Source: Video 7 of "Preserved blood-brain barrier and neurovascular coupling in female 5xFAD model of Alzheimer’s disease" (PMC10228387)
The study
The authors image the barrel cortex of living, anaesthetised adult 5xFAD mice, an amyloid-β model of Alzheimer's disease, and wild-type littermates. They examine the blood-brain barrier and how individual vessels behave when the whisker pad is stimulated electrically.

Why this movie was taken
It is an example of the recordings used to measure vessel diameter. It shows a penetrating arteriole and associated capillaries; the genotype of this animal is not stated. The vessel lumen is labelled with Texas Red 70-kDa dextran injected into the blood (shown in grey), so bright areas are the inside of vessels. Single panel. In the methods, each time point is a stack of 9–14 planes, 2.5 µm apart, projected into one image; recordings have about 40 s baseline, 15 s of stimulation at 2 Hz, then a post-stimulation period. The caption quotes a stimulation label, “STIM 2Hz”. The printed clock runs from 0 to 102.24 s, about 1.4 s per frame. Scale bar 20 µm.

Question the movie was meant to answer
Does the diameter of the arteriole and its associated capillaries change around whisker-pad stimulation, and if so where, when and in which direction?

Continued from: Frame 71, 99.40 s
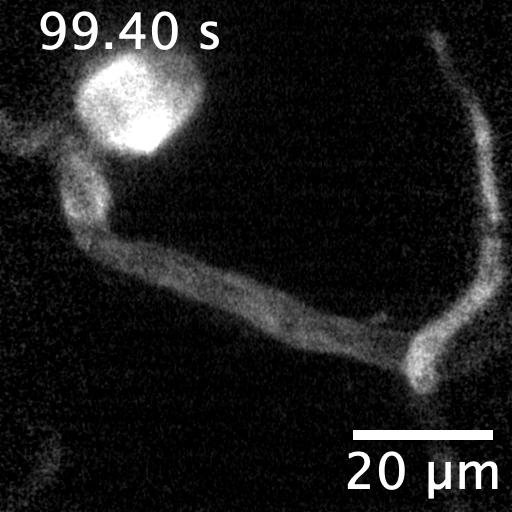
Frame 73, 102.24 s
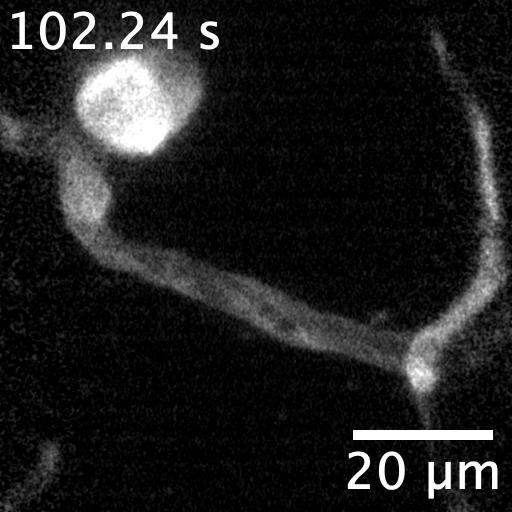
The recording ends with the arteriole at its resting calibre about 49 s after stimulation stopped, its last reading within 1% of the baseline mean. Smooth muscle has therefore returned to its original tone after one cycle of dilation, slow recovery and a slight, uncertain dip. The adjoining vessel's first segment remains slightly wide while its dark core fills with dye, so its width again does not follow red-cell content alone.

Most dark patches in the adjoining vessel still change from one time point to the next, as expected if red cells are moving, but the round spot about 2 µm wide is still exactly where it was during baseline. It is more likely an adherent cell or a bulge of the wall than flowing blood.

The junction spot has regained its peak while the vessel beyond it and the separate small capillary show more clearly. This reverses the last change and favours depth shifts over capillary opening or closing. The thin capillary's gap remains dim.

Taken as a whole, the arteriole dilated during whisker-pad stimulation by about 9% and recovered within about 15 s of its end, with smaller widening in associated capillaries. One recording of unstated genotype cannot show whether this coupling is normal or impaired.

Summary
A penetrating arteriole carries blood from the brain surface into the barrel cortex. Unseen smooth muscle and pericytes set vessel calibre. When whisker input activates neurons, these cells normally relax and local flow rises. Here the plasma dye shows only the lumen.

During baseline, the arteriole held about 15 by 18 µm, with slow swings of up to about 2%. The stimulation label first appeared at 38.34 s and was last present at 52.54 s. The arteriole began to widen at about 44 s, was clearly wider at 45.44 s, and peaked at 49.7–51.1 s, about 9% or 1.5 µm above rest. It was still about 8% wider at 55.38 s, lost half of the increase by about 60–61 s, and was back in its resting range by 66–68 s. A further dip of 2–3% lasted from about 87 to 95 s.

The capillaries changed less. The thin capillary beside the junction widened by about 5–7% together with the arteriole, and the adjoining 6–7 µm vessel by about 3–4%. The short first segment was about 7% wider on average, but swung nearly as far without stimulation. Shifting dye patterns suggest that blood kept moving.

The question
Yes. The arteriole dilated during whisker-pad stimulation. Its walls moved outward in all measured directions, opposite walls by about 0.6 µm each, far beyond the resting scatter, so sideways tissue drift cannot explain it. The start, about 6 s after the label appeared, was later than the 1–2 s usual in rodents (PMC11369082), and anaesthesia slows the response (PMC8270975). Smooth-muscle relaxation is the probable cause, although those cells are not labelled.

The associated capillaries probably dilated too, less and less certainly. Their rise overlapped with the arteriole's, so the order cannot be resolved at 1.4 s per time point. Pericyte relaxation, passive stretching by higher pressure, and a contribution from depth shifts remain possible. No clear response was seen farther along the thin capillary. The late dip could be a post-stimulus undershoot, but it resembles a spontaneous swing before stimulation. Repeated trials are needed, and genotype remains unknown.

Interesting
First, the adjoining vessel keeps its small widening at about 61 s, when the arteriole has lost more than half of its own. The branch may regain tone later or stay filled by raised pressure. Confidence is low, because the change is only 3–4%. Pericyte calcium imaging with faster scanning over repeated trials would test it.

Second, the thin capillary has a dark gap that keeps its place from the first frame to the last. Its brightness is about half that of the capillary around it at rest, falls to about a third around and after the dilation, and later recovers. A bend leaving the sampled depth, with slight movement as the arteriole widens, would explain this; a local narrowing or an adherent leukocyte, of the kind that stalls capillaries in Alzheimer's mouse models (PMC8754422), is also possible. Confidence in its persistence is high; confidence in its cause is low. Leukocyte and pericyte labels, line scans and finer depth sampling would test this.

Third, a round dark spot about 2 µm across stays fixed inside the adjoining vessel throughout, about 19 µm short of the junction, while the dye pattern around it is redrawn at each time point. It could be an adherent cell or an endothelial nucleus bulging into the lumen. Confidence that it is fixed is high; its identity is unknown. Nuclear, platelet and leukocyte labels would tell.

